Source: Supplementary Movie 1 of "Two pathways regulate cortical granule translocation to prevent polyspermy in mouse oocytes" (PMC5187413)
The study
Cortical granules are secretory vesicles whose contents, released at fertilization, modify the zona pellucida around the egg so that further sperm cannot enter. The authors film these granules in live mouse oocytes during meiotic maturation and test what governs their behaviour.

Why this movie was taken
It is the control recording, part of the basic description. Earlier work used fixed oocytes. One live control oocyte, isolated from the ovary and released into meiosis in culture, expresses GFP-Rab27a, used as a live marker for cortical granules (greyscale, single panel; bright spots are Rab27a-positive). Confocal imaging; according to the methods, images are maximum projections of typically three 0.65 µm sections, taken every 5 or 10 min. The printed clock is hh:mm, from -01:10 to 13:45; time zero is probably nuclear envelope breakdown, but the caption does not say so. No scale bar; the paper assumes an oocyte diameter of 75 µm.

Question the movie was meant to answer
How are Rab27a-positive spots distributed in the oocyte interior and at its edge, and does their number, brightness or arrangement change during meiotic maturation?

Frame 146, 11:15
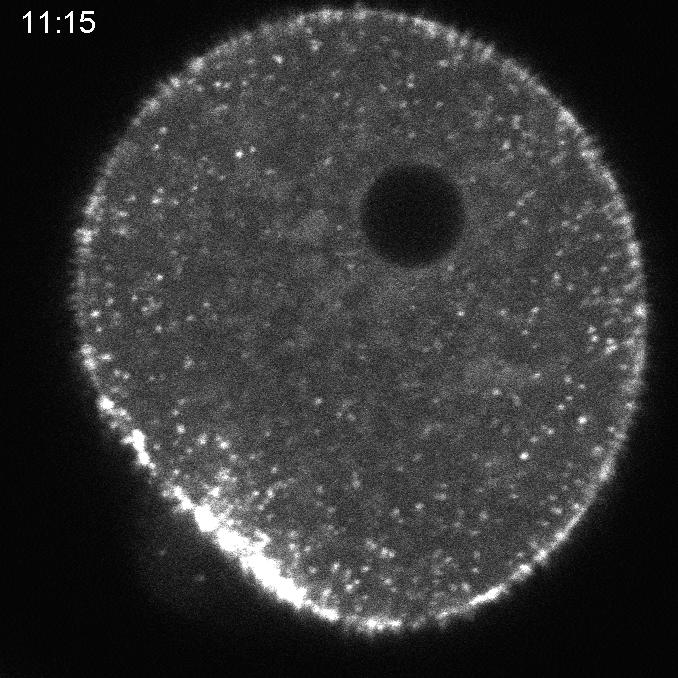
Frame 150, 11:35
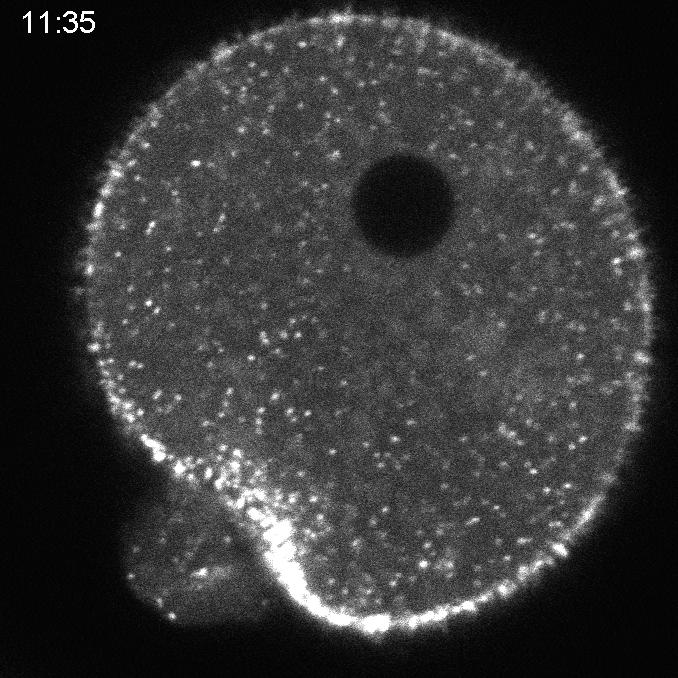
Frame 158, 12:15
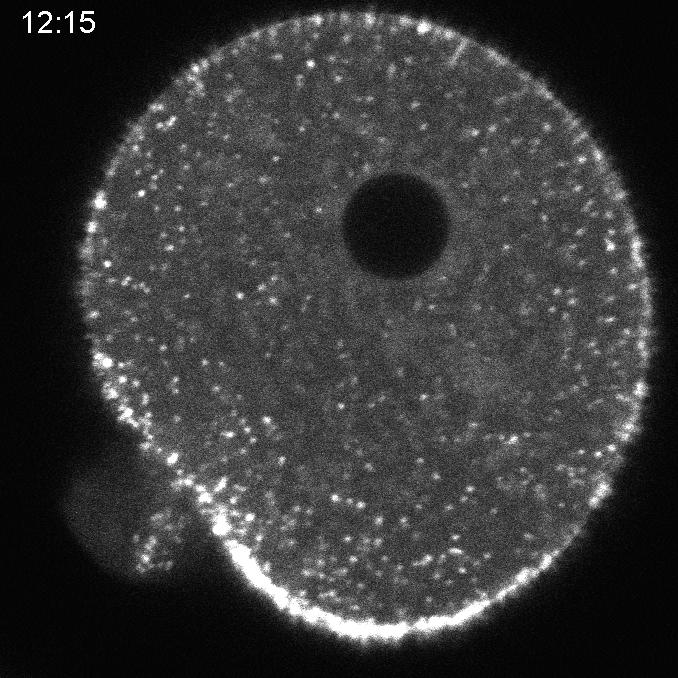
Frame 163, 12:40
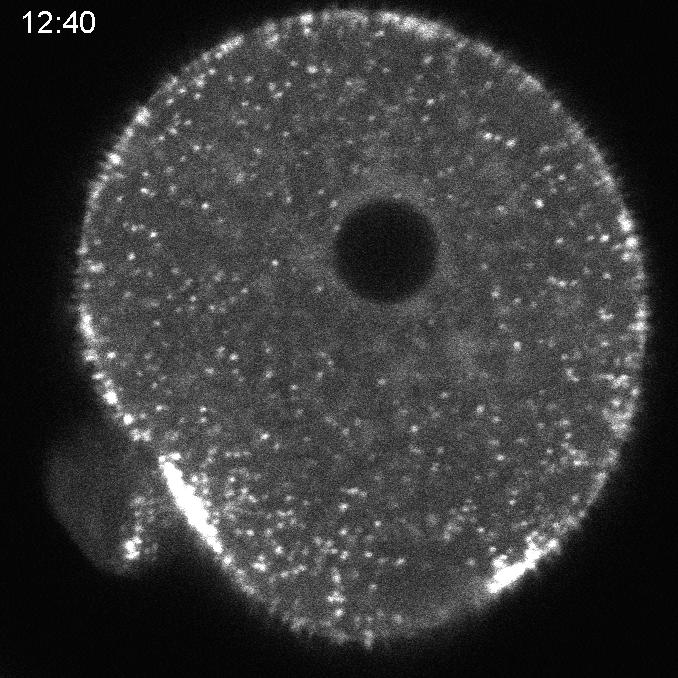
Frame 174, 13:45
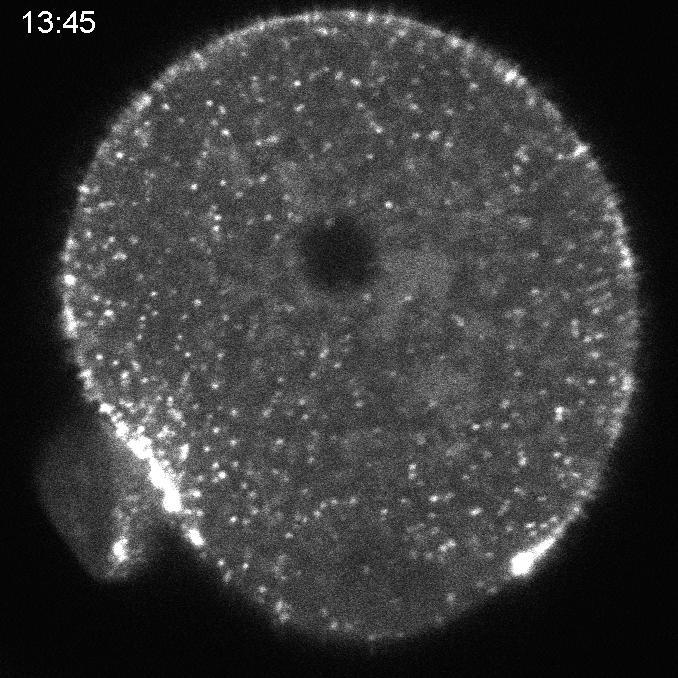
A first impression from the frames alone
The second granule-poor gap opens where the rim was brightest minutes before. Seen: at 12:15-12:20 a continuous, partly saturated Rab27a band runs from the polar body along the neighbouring cortex. By 12:30-12:40 much of this arc is dim, with dense material only at its two ends. The first gap took hours to open. The polar body and the round dark body move little over this step, so a large in-plane turn is unlikely. Inference: three readings are open. The granules could have been swept quickly into the two borders, a concentrated patch could have fused in a burst, or a small roll could have moved the section off a dense border. The first two are biologically different, and my notes favoured displacement or rotation without excluding local release.

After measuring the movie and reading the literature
Granule-poor egg-surface gap appears within five minutes
In the one maturing mouse egg filmed as a control, a bright belt of secretory granules near the polar body gives way between two frames to a wide granule-poor gap with dense ends, most likely because the imaged slice moved across the edge of a known granule-free zone, although real sweeping or release of granules cannot be excluded.

First, what cannot be tested: this file holds one oocyte, three thin sections, no chromosome marker and no marker of released contents. The cause below is inferred.

A mature mouse egg keeps a surface patch over its meiotic spindle free of cortical granules. This oocyte makes one such patch slowly before the first polar body. Does a second one open within minutes?

Seen, once in one oocyte: a partly saturated Rab27a belt grows beside the polar body until about 12:20, looks blobby at 12:25, and at 12:30 is a dim arc with bright ends. Rim signal in the arc falls from 52 to 16 in one step. Arc and borders together lose 41%; the right border gains little and the left dims, although saturation could hide a gain. Other rim and cytoplasm keep their brightness. The first gap widens over hours in the same kymograph.

Inferred: most likely, 60%, the section moved across the dense edge of a domain already there. The first reader trusted the polar body and dark body to exclude a turn. They exclude in-plane rotation only; a roll about the line joining them would spare both and still move the arc. Geometry gives belt, sudden wide gap and little further widening from a 4-8 degree roll. I then asked whether the rest of the rim changed. During the visible reorientation at 10:25-10:45, granule pattern retention drops to 0.37-0.40; at 12:25-12:30 it drops to 0.368, rank 2 of 32, against a baseline of 0.461. Depth cues change soon afterwards.

Against this: the polar body image shows no dip, the depth cues lag by 10 min or more, the two-step rim correlation is ordinary, and a scan of roll axes is inconclusive. Faster granule turnover could also lower retention. The tests were designed after the event. Rapid redistribution (22%) and local release (17%) remain open.

Five other movies show 0 repeats, but only one extrudes a polar body, so they cannot arbitrate.

The paper reports the first free zone; its figure of what appears to be this oocyte ends at 11:35, and the other time-course figures end earlier. A review describes the second domain, its dense edge, redistribution, and release at the furrow. The gap is expected biology. Only the minute-scale opening would be new, and it is not shown here.

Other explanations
Rapid sweep into the borders, about 22%. For: dense borders; redistribution is the published main route to the second domain. Against: visible border change +27 right and -82 left versus -262 in the gap; the whole arc dims together without moving fronts; material at arc centre would need to move about 14 um in 5 min. Saturation and out-of-plane movement weaken this.
Local burst of release, about 17%. For: 41% of arc signal vanishes without visible gain; belt becomes blobby at frame 160; release between metaphase I and II is documented. Against: documented at the cleavage furrow during polar body extrusion, and calcium chelation does not abolish the second domain. No marker of released contents; Rab27a loss is not proof of fusion. Does not by itself predict reduced pattern retention on the unaffected rim.
Bleaching, gain or splice: under 1%; cytoplasm and other rim keep their level. In-plane rotation: under 3%; polar body shift 4 px.

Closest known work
Nearest, opened: PMC3228701 (review). The second granule-free domain forms over the metaphase II spindle, largely by redistribution, with higher granule density at its edge; release occurs in the cleavage furrow during polar body extrusion and only enlarges the free area. Same: place, stage, dense border, both biological rivals. Left as possibly new: only a minute-scale opening, which this movie does not establish.
PMC8446563 (opened; review): domains linked to metaphase I and II chromosomes; premature granule loss. No opening kinetics in the passages read.
PMC6310882 (opened): live lectin imaging of triggered release in mature eggs; irregular domain boundary after in vitro maturation. Does not film domain formation in the passages read.
PMC6531442 (opened): granule anchoring and release; passages read do not address domain formation.
PMC2746308 (opened): chromatin induces a granule-free actomyosin cap; mechanism, not timing.
Not opened: PMC4814827 (Rab6a and the domain); Deng 2003 and the other primary papers, known through citations in checks.

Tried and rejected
Cytoplasmic haze under the gap as a sign of Rab27a leaving membranes: 71.2, 71.9, 71.8 in frames 159, 161 rounded order 159-160-161 as printed; no clear rise, and no positive control, so it does not count against release.
Outline bulging as membrane addition: outline varies by several px between frames, unusable.
Rim sharpness as focus test: gap signal too weak after frame 161.
Dark body radius as roll test: insensitive near its equator (inference).
Far-versus-near sector test for a chosen axis: pairs 159-160 and 160-161 low far from the axis (ranks 3 and 5 of 32) with near sector ranks 14 and 27, but 158-159 and 161-162 go the opposite way and the full axis scan is inconclusive, so I no longer use it as support.

